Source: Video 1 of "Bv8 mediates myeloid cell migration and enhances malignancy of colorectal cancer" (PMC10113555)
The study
The authors use human colorectal tumour tissue, myeloid cell lines, primary neutrophils and a colorectal cancer cell line (Caco-2) to study what the secreted protein Bv8 (prokineticin 2) does to myeloid cells and cancer cells.

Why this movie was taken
It is the real-time chemotaxis assay. Neutrophils freshly isolated from human blood were left to adhere in a poly-L-lysine-coated CellDirector 2D chamber. Medium with 100 nM recombinant human Bv8 and plain medium were pumped in at 1 µl/min to make a continuous 0 to 100 nM gradient; the text indicates that the 0 nM side is on the right. Single panel, bright field, 10× objective, no fluorescent marker. Magenta circles mark tracked cells and coloured lines are their movement traces; the meaning of the line colours is not given. Recording is described as 2 h at 0.5 frames per minute; the span of this file is not stated. No clock or scale bar is visible.

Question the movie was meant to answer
Do human neutrophils move directionally in a Bv8 concentration gradient, and if so, which way?

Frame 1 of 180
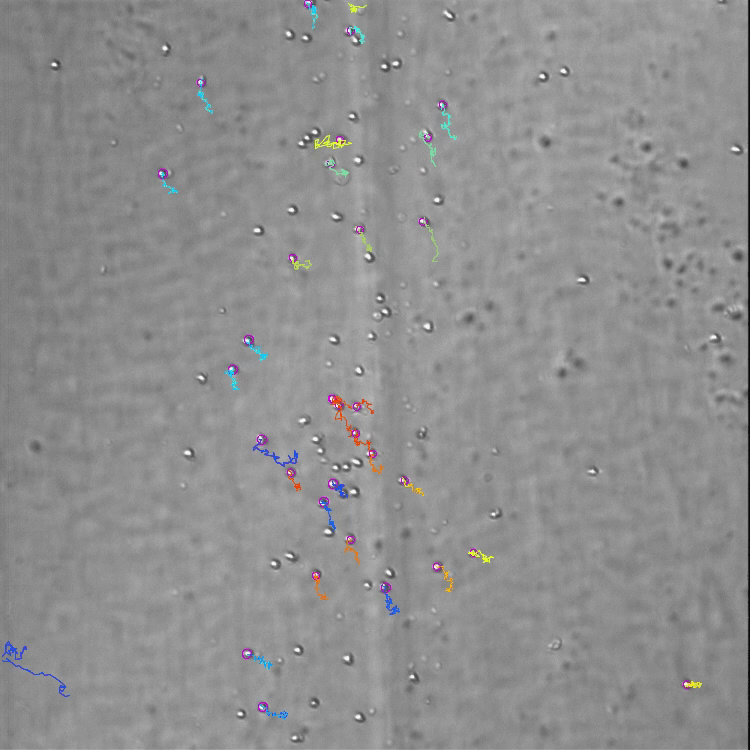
Human neutrophils, freshly taken from blood, sit on poly-L-lysine in a gradient of Bv8, with the Bv8-free side on the right. Bv8 acts through the G-protein-coupled receptors PKR1 and PKR2. In neutrophils generally, chemoattractant receptors signal through Gi to build branched actin at the leading edge, while RhoA and myosin contract the rear. A cell compares receptor occupancy across its body, so a gradient can steer it either up or down, whereas uniform ligand mainly raises random motility. The experiment asks which of these Bv8 produces.

At this moment most cells are compact, round and refractile, singly or in small groups and most numerous near the middle of the chamber. None shows an obvious broad lamellipodium or long tail, so they look resting or weakly polarised, although 10× bright field would miss thin protrusions. Each circled neutrophil sits at one end of a trace already drawn in the first frame, so the traces probably show paths still to come. Most wind short distances toward the right and downward, suggesting slow, frequently turning movement with a shared bias. That could be migration away from Bv8, but flow or stage drift could also give a common direction; untracked cells and debris will help separate these.

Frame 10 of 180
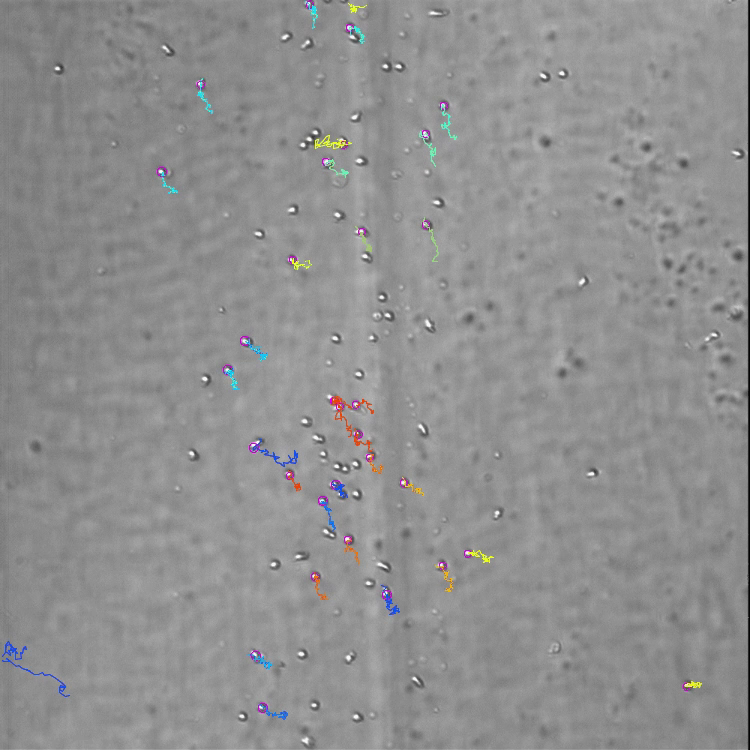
Some neutrophils are now polarising: several cells that were round have stretched into ovals or short rods, mostly untracked ones along the middle of the chamber, plus one near the right-hand side. This is probably the step from resting to motile, with actin-driven protrusion at one end and myosin contraction at the other, though neither can be resolved here. Bv8 may be the trigger, but adhesion to poly-L-lysine can also prime neutrophils, and many cells remain round.

Displacement is still small, mostly less than about a cell diameter, and mixed in direction: one tracked cell left of the middle group crawls toward the Bv8 side, while another lower in the chamber moves away from it. Shape change without a common heading looks more like early activation than established chemotaxis. The circled cells now lie further along their pre-drawn paths, supporting the reading that these show future movement. Dark, out-of-focus background spots stay in place, which argues against stage drift, but they are not lying loose among the cells and so cannot test for a weak push from flow. Small in-focus specks beside the cells can test it, and these shift slightly down the chamber, as the cells do.

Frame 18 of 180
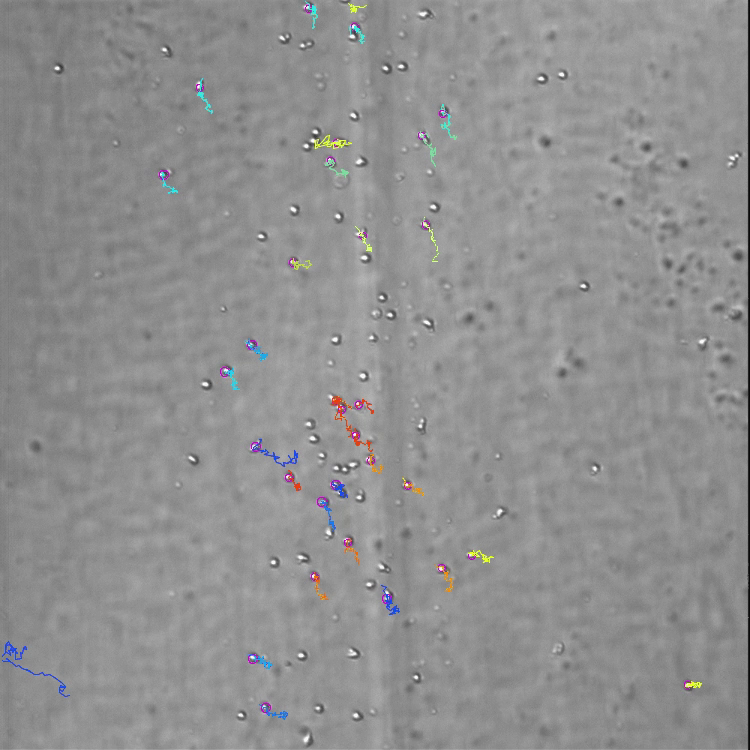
The neutrophils are cycling in shape without settling into stable polarity. Several untracked cells that were stretched, along the middle of the chamber and one near the Bv8-free side, are now shorter or rounder. The elongation I earlier read as a step toward motility was therefore, at least in those cells, transient. Probably Rac-driven protrusion and RhoA–myosin contraction are still alternating, with no lasting front and rear.

Movement along the gradient remains mixed. Of two tracked neighbours left of centre, one advances toward the Bv8-free side while the other edges the opposite way. Two untracked cells, at the top and near the right edge, shift further, toward Bv8.

Many cells also share a small displacement down the chamber, across the gradient, while the out-of-focus background spots stay fixed. That disfavours stage drift. In flow-based gradient chambers the medium runs along the channel, perpendicular to the gradient, and its shear displaces neutrophils in that direction [PMC7158383]. Weak flow could therefore be pushing loosely attached cells, so this component says little about Bv8 sensing. The in-focus specks move too little in this interval to settle it.

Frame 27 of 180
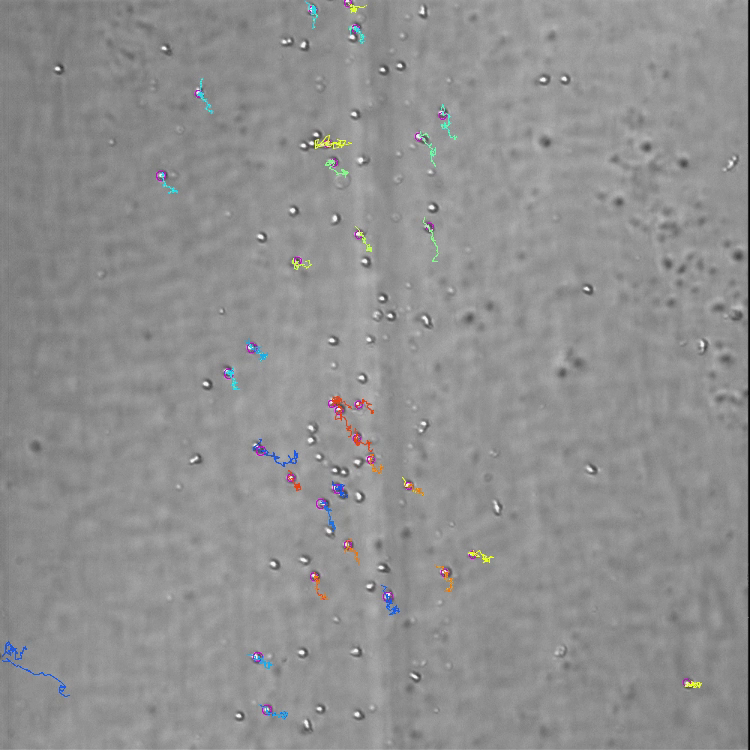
The neutrophils are repolarising and crawling individually, still without a common heading. One untracked cell just right of centre drew its stretched body in to a compact shape, then lengthened along a new axis. This fits a cell dissolving one front and building another, probably through new Rac-driven actin with myosin retracting the old end. Near the Bv8-free side, another cell has stretched into a short rod and shifted slightly toward Bv8.

Along the gradient, several tracked cells on the Bv8 side edge toward the Bv8-free side, but some tracked and untracked cells near the midline edge the other way. This is at most a weak bias, and the tracked cells alone may not represent the population. In the central cluster, one cell pulled away from two neighbours toward the Bv8-free side.

The largest move is by an untracked cell at the bottom, which steadily travels over a cell diameter across the gradient, opposite to the small shift of several others. Uniform flow cannot explain that, so it is probably active crawling, though weak flow may still move other cells.

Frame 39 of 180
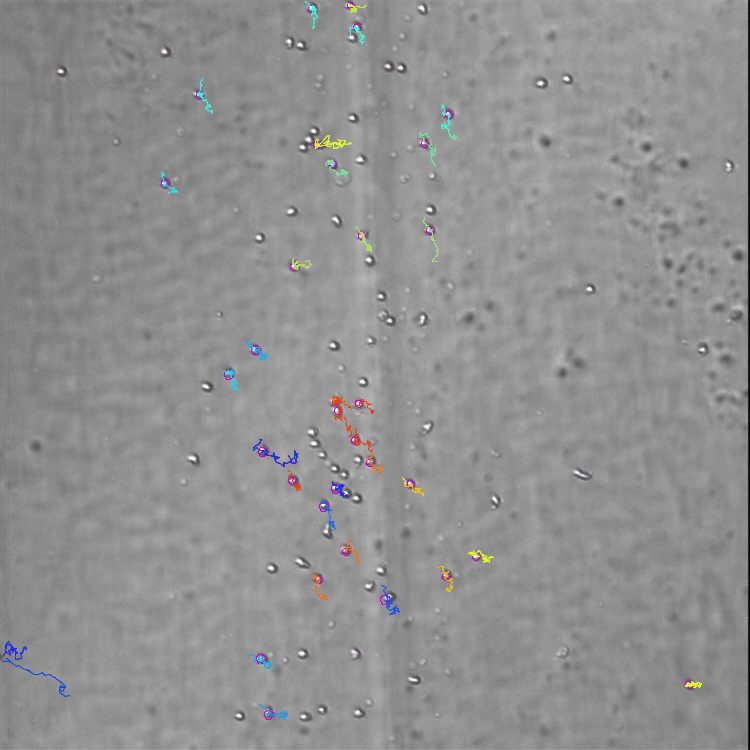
The neutrophils are still switching polarity on and off, each on its own schedule. The clearest case is an untracked cell on the Bv8-free side, which stretches from an oval into a long rod, reorients until its axis lies nearly along the gradient, and shifts almost a cell diameter toward Bv8. Its front is probably advancing while rear retraction lags. A cell just below the central cluster lengthens and then rounds up again, so its polarity did not hold, whereas a neighbour on the Bv8 side ends the interval drawn out into a teardrop.

Many tracked cells edge toward the Bv8-free side by a fraction of a diameter, but one in the upper group moves clearly the opposite way, and the untracked cells show little shared movement along the gradient. The apparent bias away from Bv8 therefore rests mostly on the circled subset, and may partly reflect which cells were chosen. The bottom cell keeps crawling across the gradient against the small common shift, strengthening the case for active motility.

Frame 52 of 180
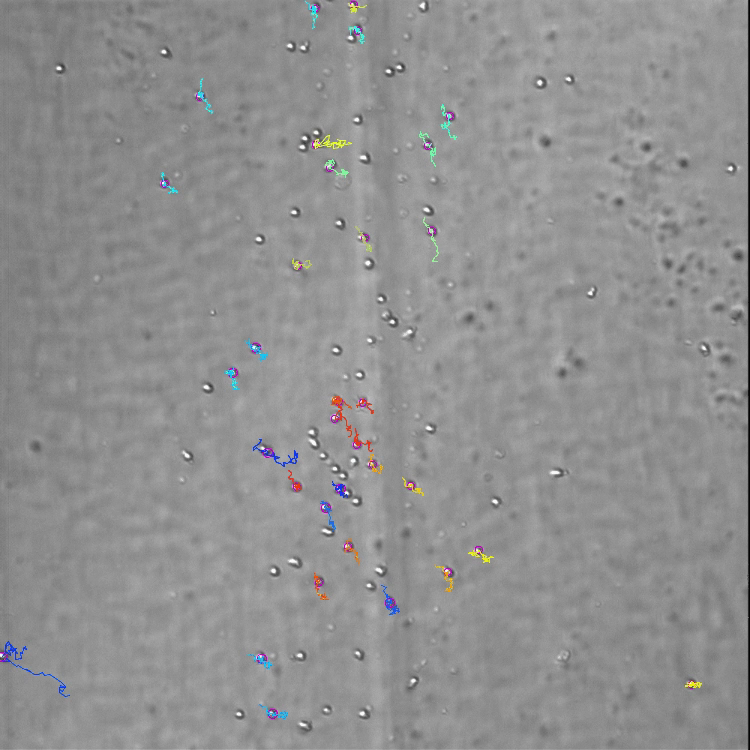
The rod-shaped neutrophil on the Bv8-free side has turned its polarity into sustained crawling. It advances steadily, more than two cell diameters toward Bv8, and its long body becomes a thick front with a short tail trailing on the Bv8-free side. Probably actin pushes the front while RhoA–myosin contraction draws in the tail, which resembles a uropod. A second untracked cell near the midline also moves over a diameter, toward Bv8 and down the chamber, with an irregular, protrusive outline. Two neighbours only stretch and round up again, so front–rear polarity still fails in many cells.

Most others, tracked and many untracked, shift a small fraction of a diameter toward the Bv8-free side, and on average slightly downward. I earlier attributed that bias mainly to the circled subset; here it is broader, and it reaches beyond neutrophils. Small specks lying among the cells, probably platelets or fragments, shift toward the Bv8-free side by about as much, while the out-of-focus background spots stay fixed. Passive displacement by flow therefore probably accounts for much of this component, and the clearest active crawlers oppose it, so a repulsive response is not shown.

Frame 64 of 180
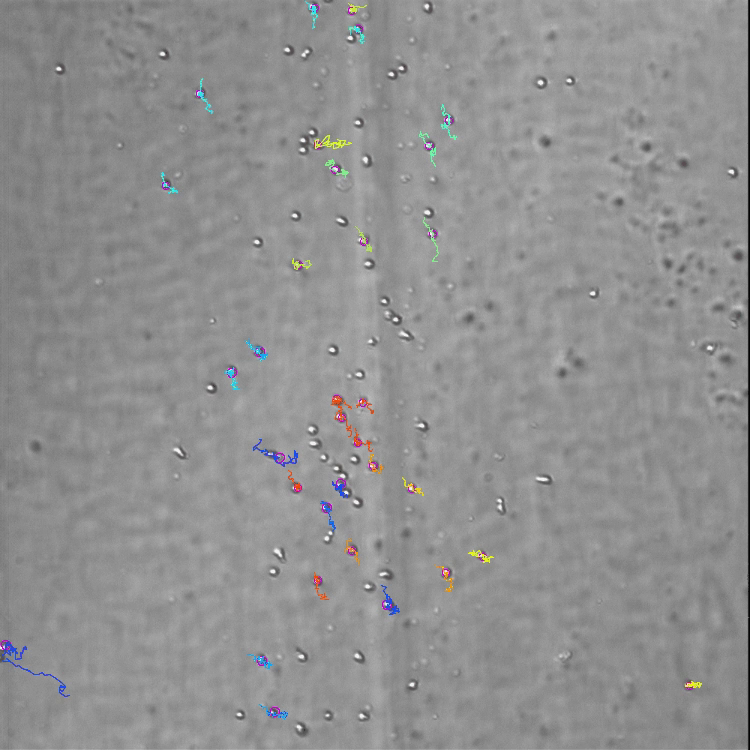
Polarised crawling has spread to more neutrophils, and most of the clearest movers head toward Bv8. The rod-shaped cell on the Bv8-free side continues that way by over a diameter, more slowly than before. It swings obliquely, then realigns with the gradient, as if its front is being re-aimed without being lost. An untracked cell below and left of the central cluster becomes a teardrop and moves well over a diameter toward Bv8 and up the chamber, while two other elongated cells shift nearly a diameter toward Bv8.

Not all agree: a tracked cell left of the cluster advances about as far toward the Bv8-free side, and an untracked cell on that side bends and turns across the gradient.

Compact cells mostly drift slightly downward, with mixed movement along the gradient, probably passive. This weakens the broader away-from-Bv8 bias I described last time. Attraction by PKR signalling is possible, but so few cells could still reflect random motility.

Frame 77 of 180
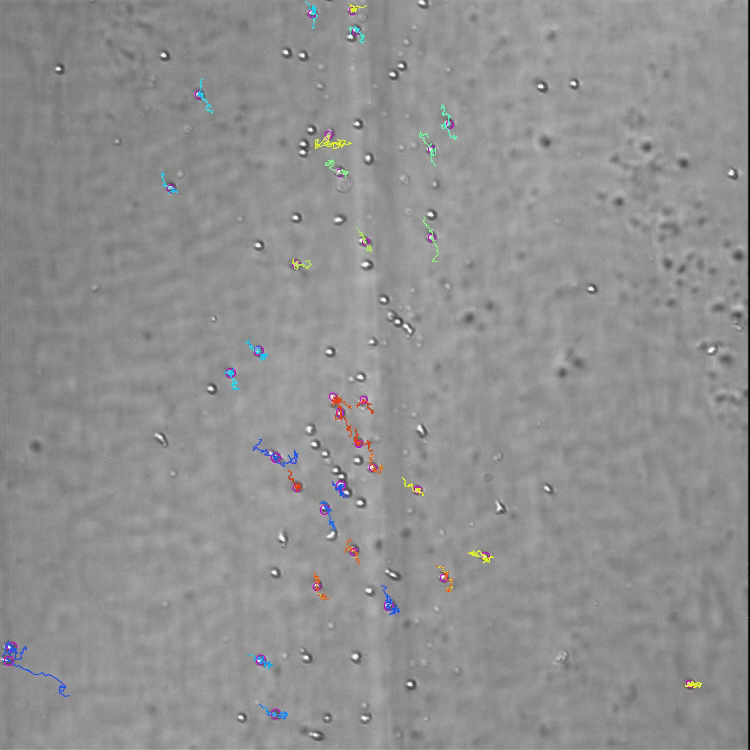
The neutrophils' polarity proves reversible even in the best crawler. The rod-shaped cell on the Bv8-free side has contracted into a short oval and slipped about a diameter down the chamber, ending its run toward Bv8. The front I thought was only being re-aimed has therefore collapsed, perhaps as Rac-driven protrusion failed while RhoA–myosin contraction continued.

The outlying teardrop on the Bv8 side keeps its axis and advances about two diameters farther up the gradient, its tail trailing. Below and left of the central cluster, another cell rounds, re-extends along a different axis and travels over a diameter up the chamber, against the common drift. Near the bottom, an elongated cell moves over a diameter toward the Bv8-free side, and a tracked cell in the upper group does so with an upward component.

The clearest movers thus no longer favour Bv8. Together with mostly static compact cells, this looks more like intermittent random motility than consistent gradient sensing so far.

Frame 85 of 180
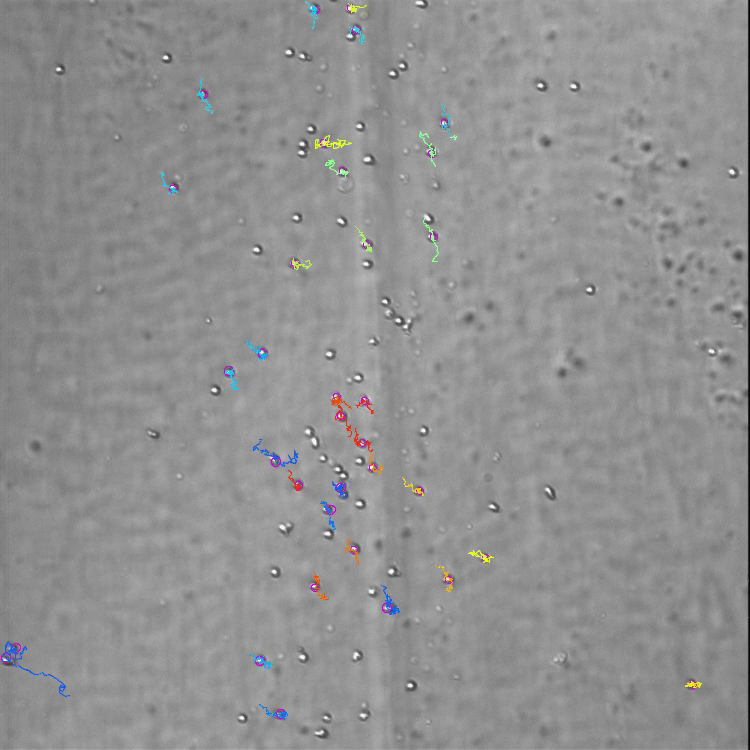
Most neutrophils are losing or rebuilding polarity rather than extending their runs. The outlying teardrop on the Bv8 side advances about a diameter farther, then stalls and shortens, its axis turning toward the gradient. A crescent-shaped cell below the central cluster rounds up. Its neighbour becomes compact, moves about a diameter up the chamber, then develops a two-lobed outline, possibly two protrusions competing before one front wins. Within the cluster, a round cell stretches beside its neighbour, while at the end of the midline chain a smooth oval cell becomes ragged and pointed, probably by protruding in several directions without a dominant front.

Headings still conflict. The tracked upper cell that had moved toward the Bv8-free side now moves about a diameter down the chamber with a small component toward Bv8. A right-hand cell shifts toward Bv8, but the bottom elongated cell continues the other way. These reversals support intermittent motility with weak directional persistence; they do not exclude a small population bias.

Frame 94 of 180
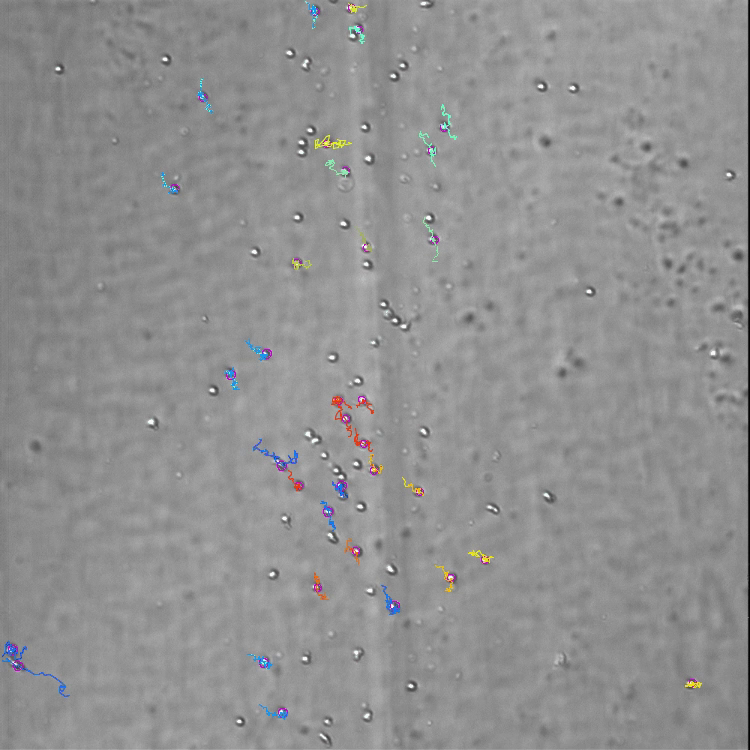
Several neutrophils are now rebuilding a front after stalling, but mostly on axes that do not follow the Bv8 gradient. The outlying former teardrop on the Bv8 side swings its axis across the gradient, moves about a diameter up the chamber, then rounds. The two-lobed cell below the central cluster first becomes one body elongated up the chamber and then advances that way, consistent with one protrusion outcompeting the other, probably through Rac-driven actin. Both oppose the slight common downward shift, so flow alone cannot explain them.

Elsewhere polarity is gained and lost asynchronously: the bottom cell stretches, while the stretched cell in the cluster and the ragged one ending the midline chain become compact.

Of the two circled cells that have crawled into view at the far Bv8 edge, the lower one leaves the other behind and moves about a diameter toward the Bv8-free side and slightly downward. The other circled cells shift that way by only about a seventh of a diameter on average, and the untracked compact cells show no net shift along the gradient. A weak bias away from Bv8 is therefore confined to the circled set here, which could reflect a responsive subset or which cells were chosen.

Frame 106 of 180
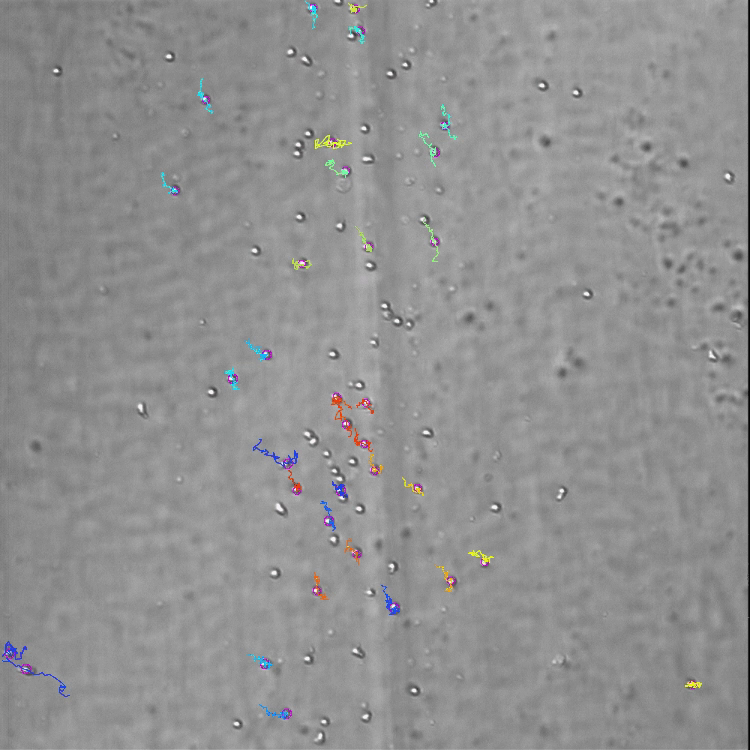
The neutrophils are now re-aiming by competition between protrusions, and the outcomes still do not follow the Bv8 gradient. On the Bv8-free side, the cell that earlier ran toward Bv8 as a rod stretches along the gradient, bends sharply, then straightens across it, ending over a diameter farther from Bv8. It has thus begun to retrace its own run. Its neighbour forks into several projections but retracts to a compact body, and the cell ending the midline chain becomes star-shaped before rounding. Probably Rac-driven actin starts several fronts: in the first cell one prevails, whereas in the others contraction outlasts them all.

The outlying cell on the Bv8 side recovers from its rounding, crawling well over a diameter up the chamber and toward Bv8. The cell below the central cluster bends, then lengthens while also moving up the chamber. In contrast, a circled cell at the far Bv8 edge moves about a diameter toward the Bv8-free side.

Opposing headings, one of them a reversal within a single cell, and mixed small shifts among compact cells give little support for shared attraction or repulsion in this interval.

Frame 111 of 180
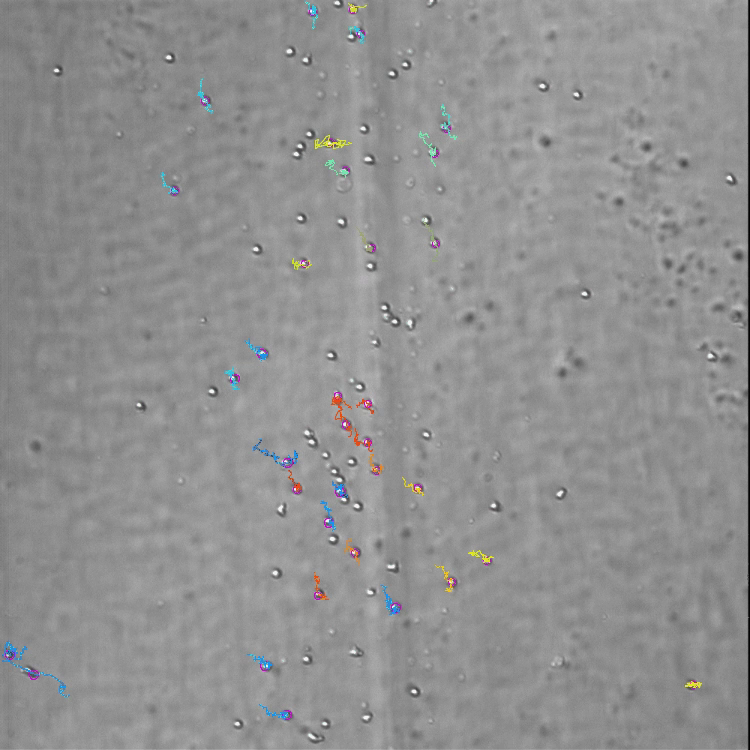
The neutrophils mostly change shape without travelling. The outlying cell on the Bv8 side draws in its tail and rounds up, pausing the run it had resumed, and the re-aimed cell on the Bv8-free side shortens almost on the spot. Meanwhile, a cell at the bottom stretches from compact into a long, curved rod, the end of the midline chain elongates again, and the cell below the central cluster becomes pointed. These opposite changes, occurring together, suggest that each cell's own balance of Rac-driven protrusion and RhoA–myosin contraction sets the timing, rather than a synchronised Bv8 response.

The clearest displacement is by the circled cell at the far Bv8 edge, which moves about another diameter toward the Bv8-free side and slightly down the chamber. Its heading has persisted, but a neighbouring tracked cell barely moves, and another tracked cell left of centre edges toward Bv8. One persistent cell is compatible with repulsion but cannot establish it; random motility remains sufficient here.

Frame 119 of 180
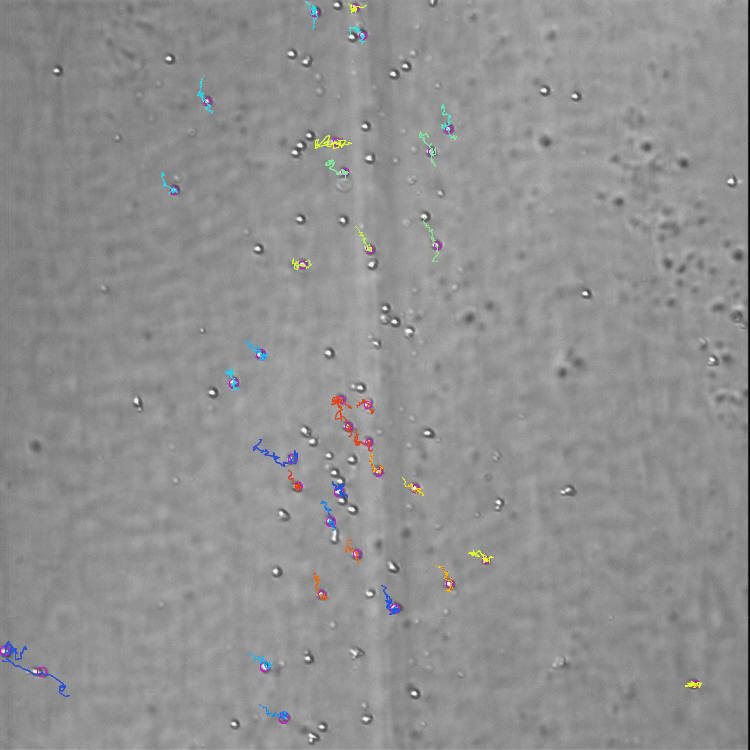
The neutrophils keep trading polarity among themselves, with little net travel. The outlying cell on the Bv8 side, round a moment ago, stretches again, this time across the gradient, but barely advances. A cell below the central cluster similarly lengthens into a short rod almost in place. Meanwhile, the long curved cell at the bottom shortens into a lumpy body, and the end of the midline chain stretches, then rounds after slipping nearly a diameter down the chamber. Extension without travel suggests that protrusion is often not coupled to firm grip and rear retraction, perhaps because integrin adhesion or myosin contraction is poorly coordinated.

The circled cell at the far Bv8 edge remains the exception: it stays elongated and moves nearly another diameter toward the Bv8-free side, while its circled neighbour edges the opposite way. An elongated cell on the Bv8-free side also moves away from Bv8, by under a diameter. These headings suit weak repulsion, but two cells amid mixed small shifts cannot distinguish it from persistent random crawling.

